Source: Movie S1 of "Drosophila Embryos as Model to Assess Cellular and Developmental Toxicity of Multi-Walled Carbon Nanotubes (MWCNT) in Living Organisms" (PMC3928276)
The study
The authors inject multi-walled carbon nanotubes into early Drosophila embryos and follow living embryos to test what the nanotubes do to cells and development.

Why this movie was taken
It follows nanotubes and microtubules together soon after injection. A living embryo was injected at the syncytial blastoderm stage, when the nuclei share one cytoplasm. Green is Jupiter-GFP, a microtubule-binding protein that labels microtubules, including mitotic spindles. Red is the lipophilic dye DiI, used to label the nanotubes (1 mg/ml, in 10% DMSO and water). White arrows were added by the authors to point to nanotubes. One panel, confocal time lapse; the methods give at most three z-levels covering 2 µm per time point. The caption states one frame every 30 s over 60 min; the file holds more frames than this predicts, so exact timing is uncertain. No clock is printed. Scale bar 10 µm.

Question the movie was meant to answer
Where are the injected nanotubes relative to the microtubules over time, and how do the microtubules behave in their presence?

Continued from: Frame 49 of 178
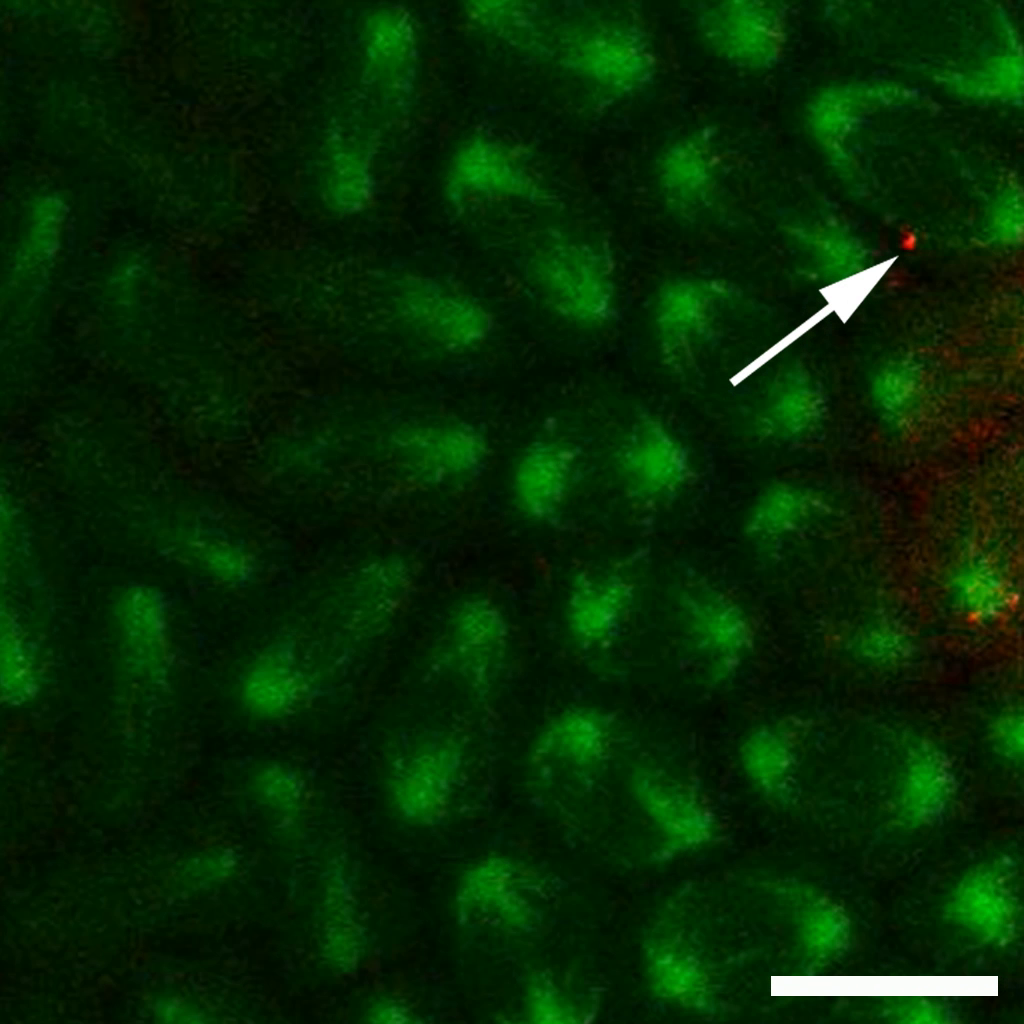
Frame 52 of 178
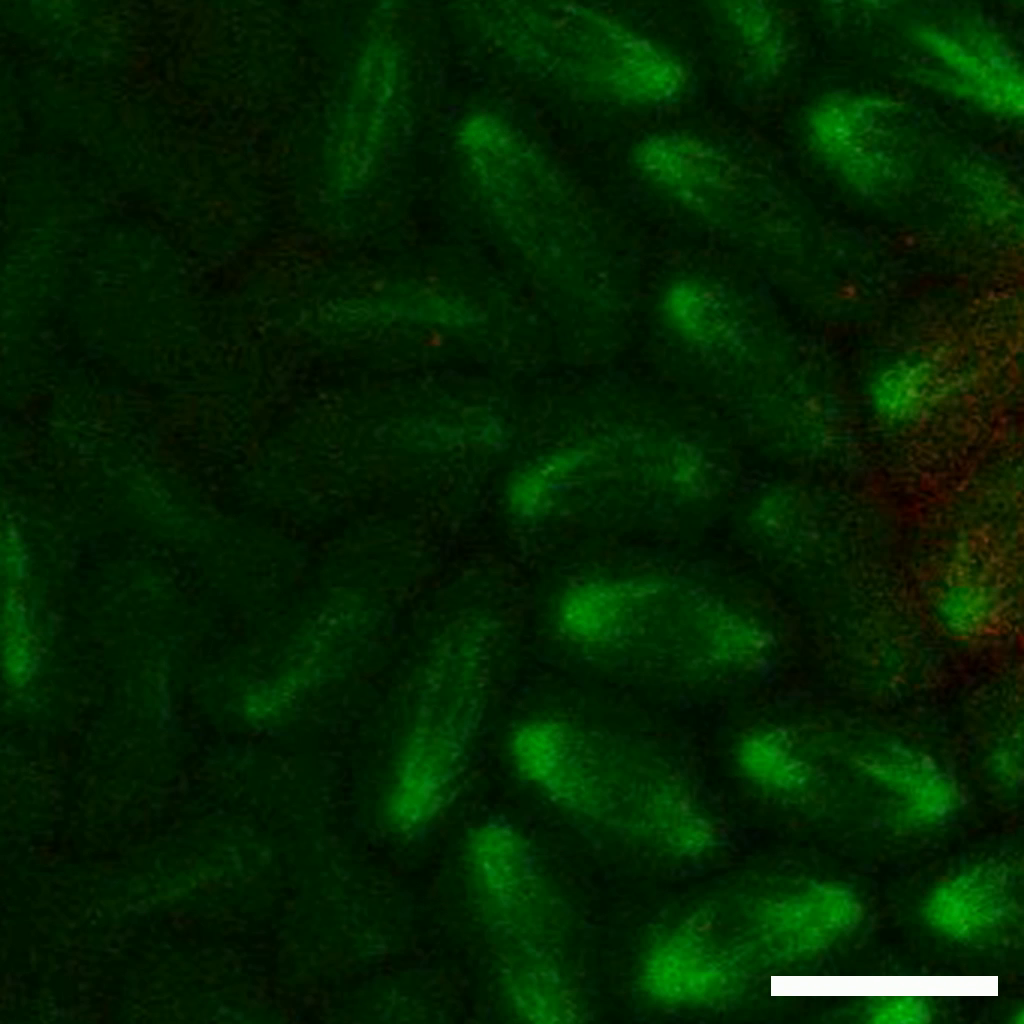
The embryo's spindle-assembly wave has swept through the middle nuclei and reached the edge of the DiI deposit. Nuclei that were dark between two asters now have Jupiter-GFP fibres running inward from tapered poles, so their envelopes have probably opened enough for microtubules to reach chromosomes, as in prometaphase. Several central pairs lengthen from about 5–6 to 7–8 µm as their arrays narrow, consistent with motors or growing microtubules pushing the poles apart. Some nuclei lag, with bundles still curving around a darker centre.

An aster bordering the deposit now extends fibres away from its pole, which weakens the idea of a strong local block; its partner is not clear, and a neighbouring pair fades. Far-side spindles also dim, probably because they sink or tilt out of the section, so dimness alone does not show microtubule loss.

The arrowed DiI particle nearly vanishes. A bright spot again touches the outer edge of the aster inside the deposit, close to where one lay shortly before, then fades while that aster stays compact. Other faint spots appear between or beside spindles, with no lasting attachment and no nearby distortion.

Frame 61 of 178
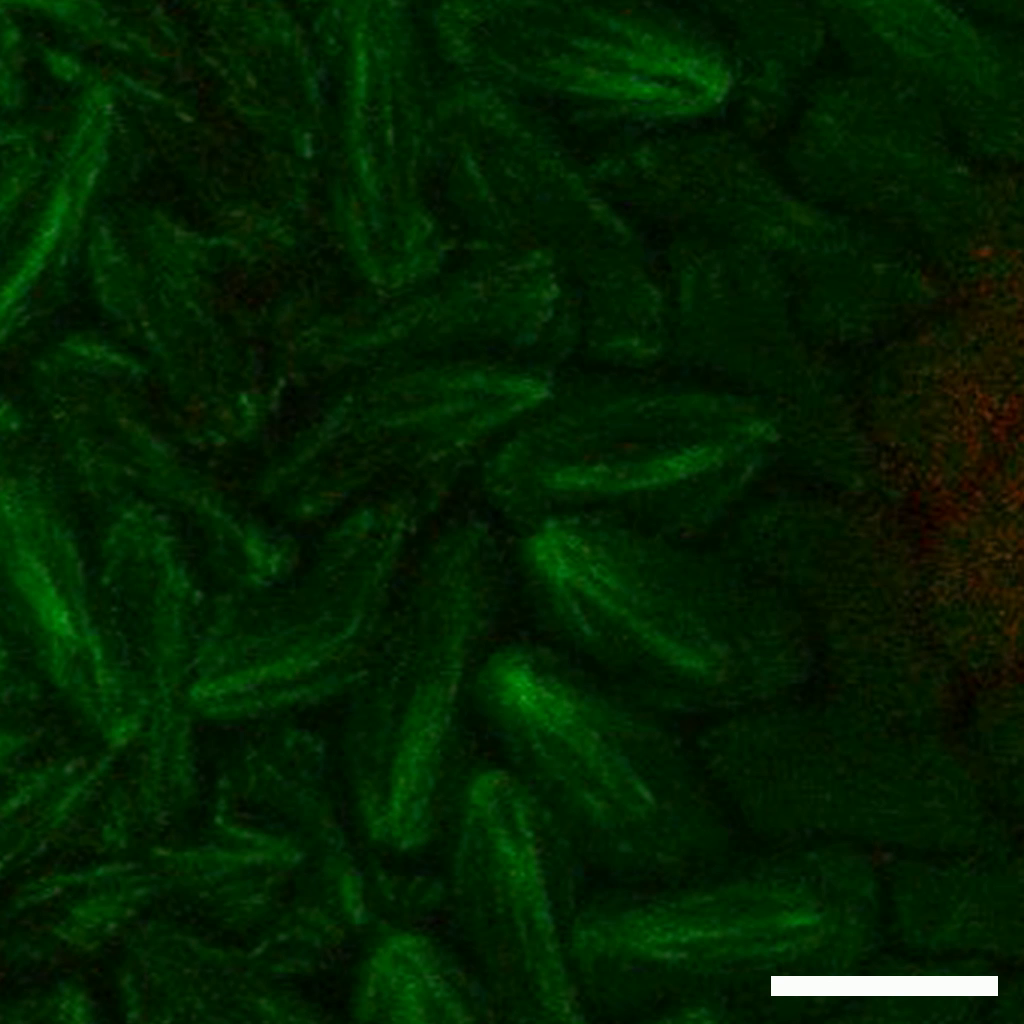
The embryo's spindles are maturing and lengthening, probably through metaphase toward anaphase, in the same order in which they formed. Several central arrays stretch from about 7–8 to 10–13 µm, and their bright poles give way to long Jupiter-GFP bundles, as expected if sliding antiparallel microtubules push the poles apart. Chromosomes are unlabelled, so their separation cannot be confirmed.

Signal first fades across the central and deposit-side spindles, then returns as crisp fibres, beginning far from the deposit. Total Jupiter-GFP in the section falls too, by about 40% from its premitotic level beside the deposit, so the spindles have probably dropped below this thin section in step with mitosis; Jupiter leaving microtubules and mixing into deeper cytoplasm remains possible. Dark seams separate neighbouring domains, possibly metaphase furrows, though no membrane is labelled.

Asters beside the diffuse DiI disappear and have not returned. Yet spindles well to either side of the deposit, equally far along the wave, stay bright for several frames longer, so these nuclei are not the last to progress. Their dimming follows the general pattern, though local microtubule loss cannot be excluded. DiI particles lie between dim domains, one for several frames at the deposit's edge, with no spindle attachment.

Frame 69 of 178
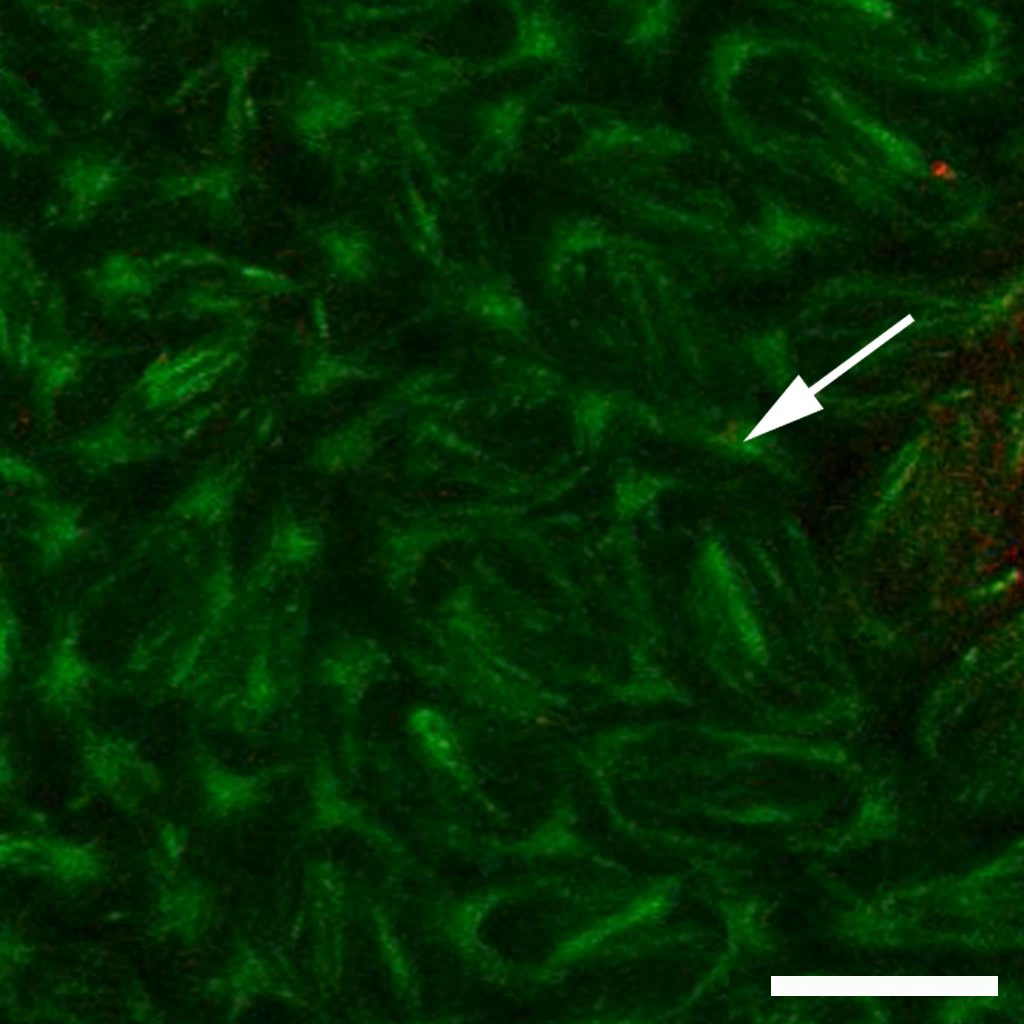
The embryo's nuclei are leaving anaphase and entering telophase, in the same wave order. Central spindles first fill with Jupiter-GFP fibres, and one stretches from about 12 to 15 µm. By the last frames most long arrays break down, leaving compact bundles about 4–5 µm long in several nuclear domains, probably midzones of antiparallel microtubules between separated daughter nuclei. Curved fibres around them enclose dark ovals, although chromosomes remain unlabelled. Meanwhile small asters reappear, first far from the deposit and then around the central spindles, as expected when falling Cdk1 activity lets centrosomes rebuild interphase arrays.

Fibres also return within the diffuse DiI, so the earlier disappearance there was not lasting microtubule loss; delay or focus explains it better. The newly arrowed DiI spot lies beside a Jupiter-GFP focus, and a brighter one sits near the end of a telophase bundle. Neither visibly distorts the arrays, but such brief contact does not show binding.

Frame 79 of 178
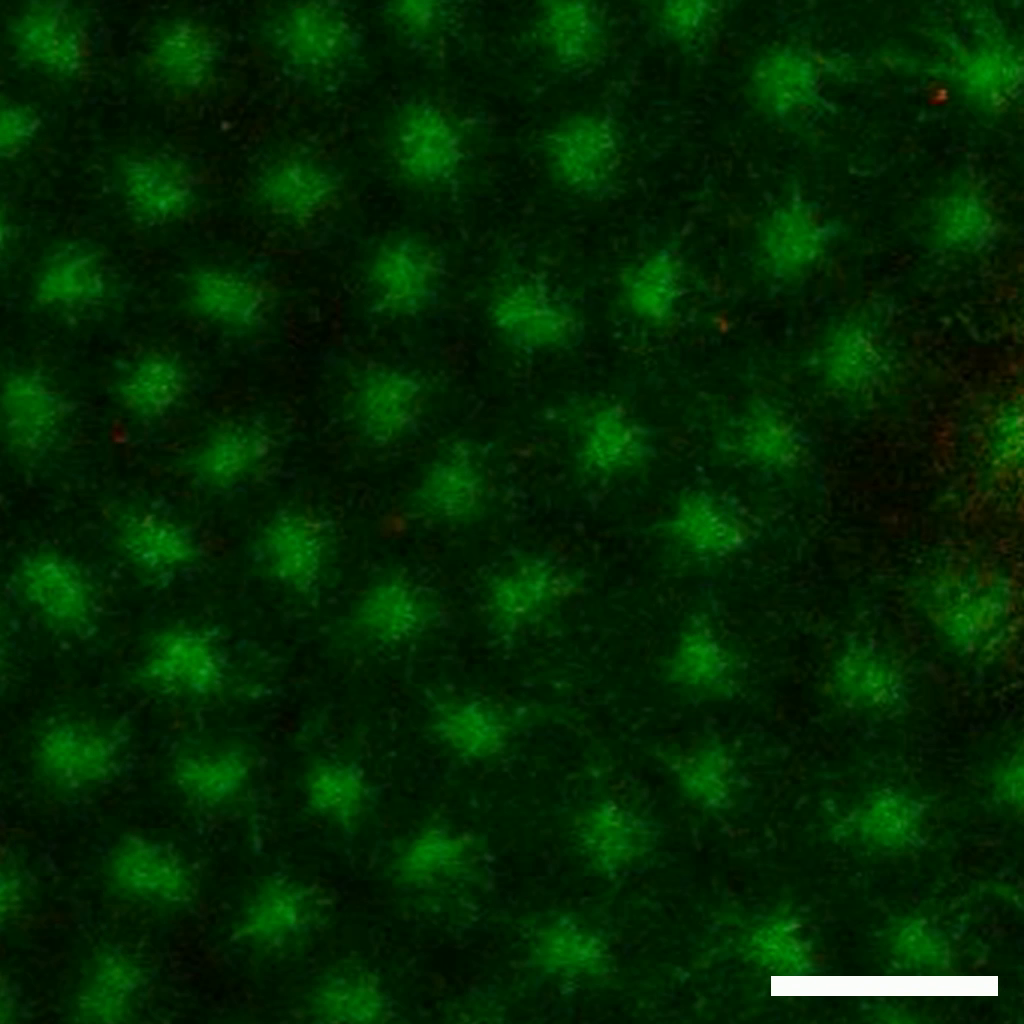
The embryo has left mitosis and entered the next interphase, with each former spindle pole now probably serving one daughter nucleus. The remaining Jupiter-GFP midzone bundles break up within a few frames, far from the DiI deposit first and beside it last, while the asters grow into round, radial arrays about 3 µm across and roughly 5–6 µm apart. As Cdk1 activity falls, centrosomes can build long astral microtubules, which probably space the daughters evenly. A few asters look elongated, perhaps with duplicated centrosomes inside, but no clear pairs have resolved. The dark ovals are no longer evident, probably because the asters sit above the nuclei in this section.

Asters also form at and inside the deposit's edge, with wider gaps, so exit there is delayed at most, not blocked. The arrowed DiI particle brightens and overlaps Jupiter-GFP fibres at the corner of a forming aster, shifts about 1.5 µm, then vanishes, and the aster completes itself there. That is contact in projection, but too short to show binding. Another lies along a fibre 2–3 µm from an aster centre for several frames without steadily approaching it, arguing against sustained dynein-driven transport.

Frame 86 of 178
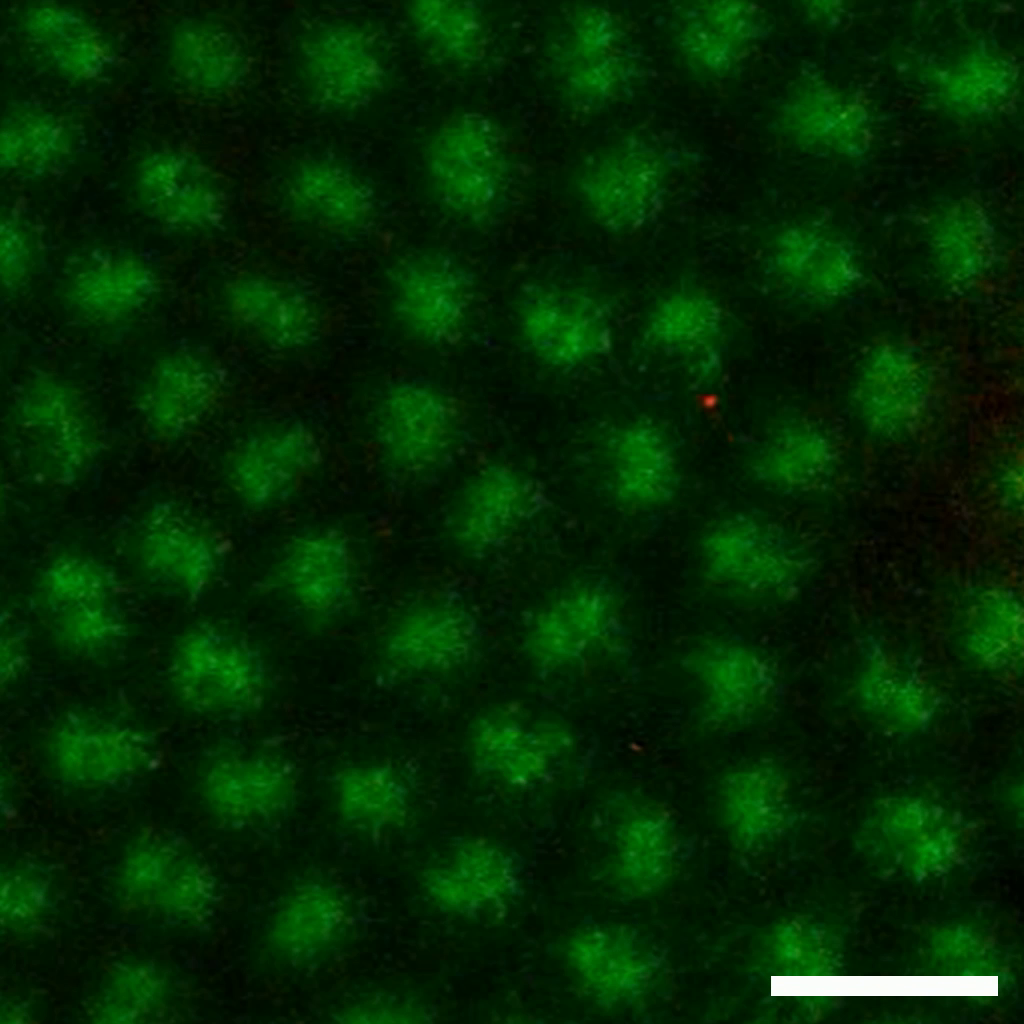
The embryo's daughter nuclei are settling into interphase, and their duplicated centrosomes are beginning to separate. The asters gradually widen from about 3 to 4 µm, lose many of their long outward fibres, and become oval, lobed or, in a few cases, ring-like. Several, mostly away from the DiI deposit, now show two Jupiter-GFP lobes roughly 2 µm apart. This supports the earlier suspicion that the elongated asters held duplicated centrosomes, though microtubules spreading over the nuclear surface could also broaden them. Asters beside the deposit enlarge too, so recovery continues there.

The whole array drifts by about 1–2 µm, through cytoplasmic or embryo movement. A bright DiI particle appears about 2–3 µm from one aster's centre, looks double for two frames, then lies roughly 4–5 µm away. This again argues against steady inward transport; splitting, rotation or two particles crossing the section remain possible. A faint microtubule extension later points toward it, but does not establish contact.

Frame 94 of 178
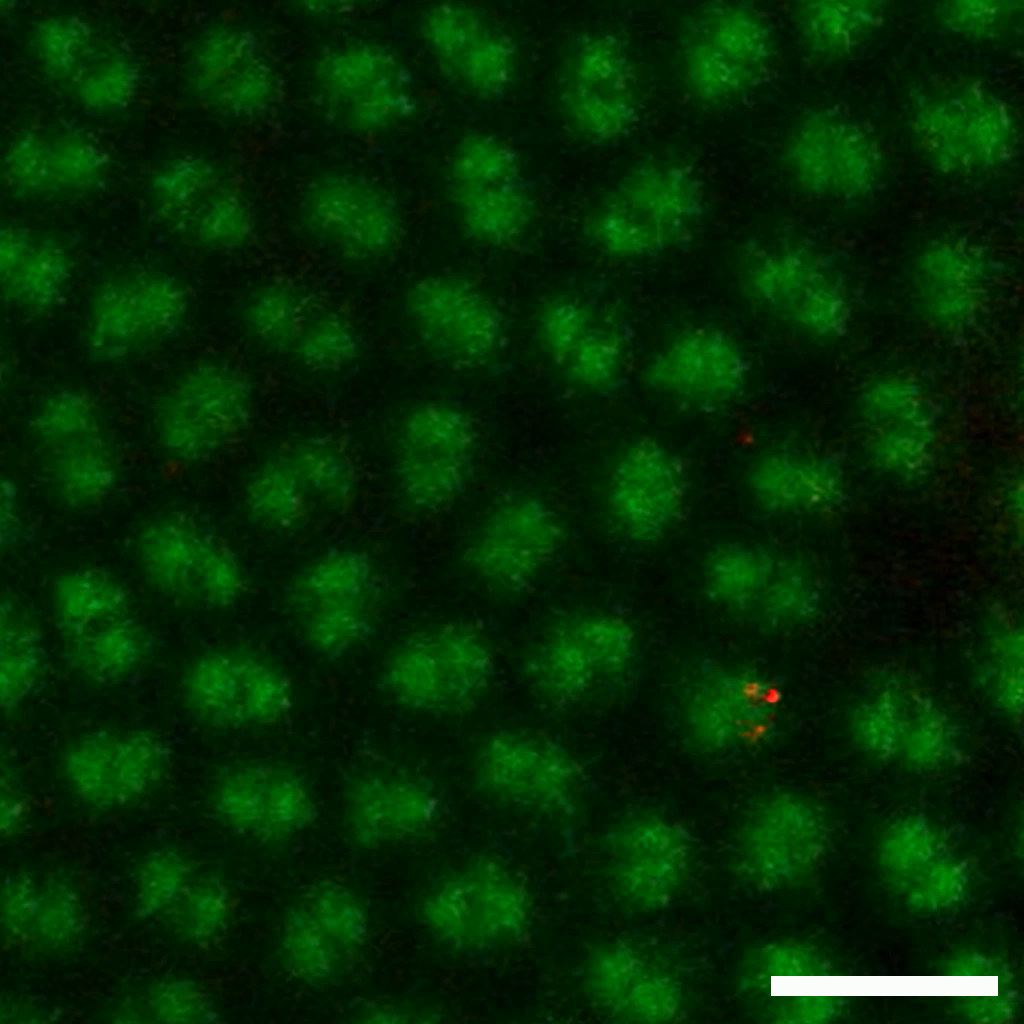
The embryo's duplicated centrosomes are now separating across most of the nuclear array, as happens early in interphase. Many single, broad asters have resolved into two Jupiter-GFP lobes about 2 µm apart, supporting the earlier suspicion that duplicated centrosomes lay inside them. The change is gradual and uneven: some asters remain undivided ovals, probably because their centrosomes are still close together or stacked in depth. Two-lobed arrays also appear beside the DiI deposit, so it does not visibly prevent separation.

The bright particle jumps about 2 µm between two successive frames while neighbouring asters shift less than 0.6 µm, then wanders between asters without settling on one. Shared drift, about 1 µm over the whole interval, does not explain that jump; free movement in the cytoplasm, or a second particle entering focus, fits better. A larger DiI cluster now appears over one aster near the deposit and stays at its flank for several frames, its spots rearranging. This is the most sustained contact so far, perhaps an aggregate caught among microtubules or lying just above them. That aster persists but shows no clear second lobe; since untouched asters also lag, this does not establish harm.

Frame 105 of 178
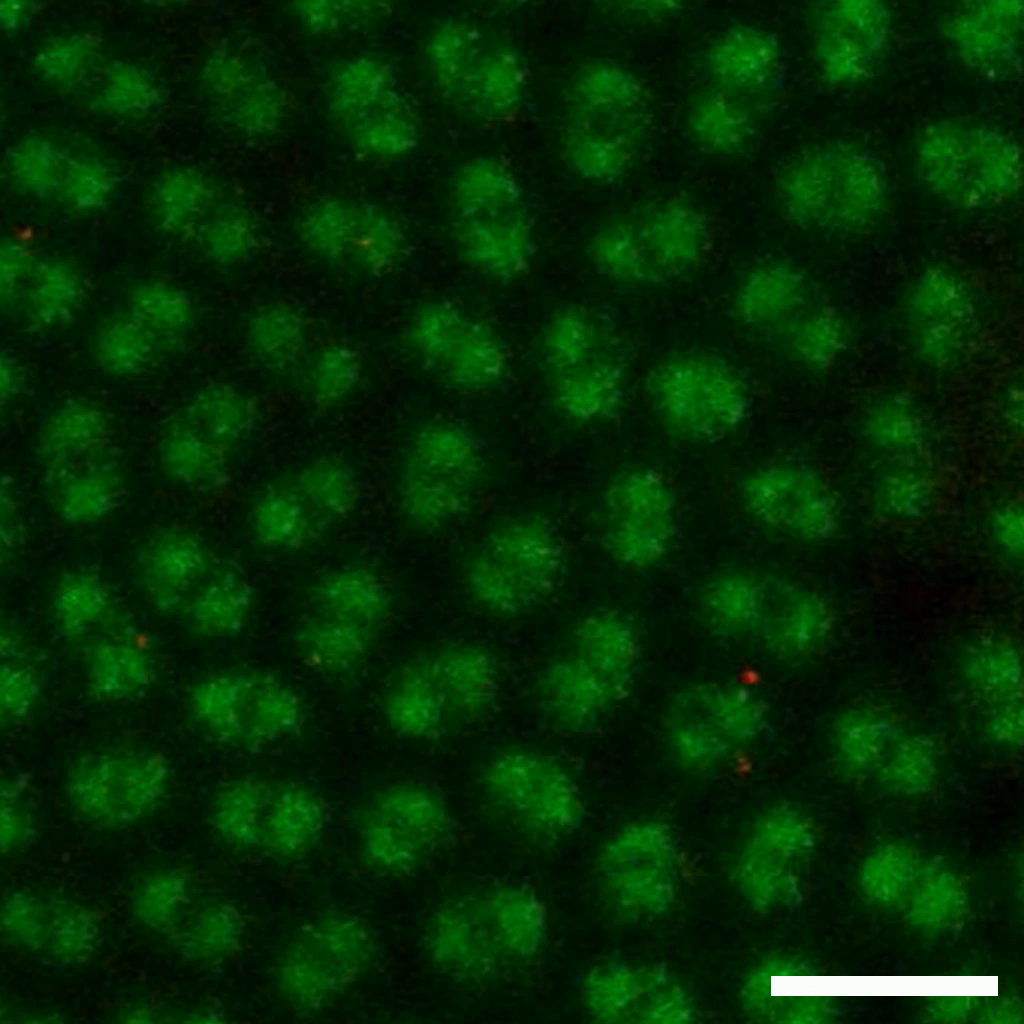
The embryo's centrosome pairs are moving steadily further apart, bringing the nuclei back toward a stage like the movie's start, one cycle later. Most Jupiter-GFP arrays now resolve into two lobes, typically about 2.5 µm apart and about 3 µm in the clearest pairs, up from about 2 µm. Others remain broad, with only a dimmer centre, so separation is still staggered. One pair bordering the DiI deposit is among the clearest, so separation there keeps pace. No spindle has formed, and the nuclei are probably still in interphase.

The aster that carried the DiI cluster now shows two lobes too, so its lack of a second lobe was at most a delay. Its DiI spots have spread from about 2 to 4 µm apart and lie at its outer margin, perhaps displaced as the array widens or by cytoplasmic flow. That weakens the case for stable capture. A second bright particle lingers beside another aster for several frames, then disappears while that aster also splits; leaving the optical section could explain its loss.

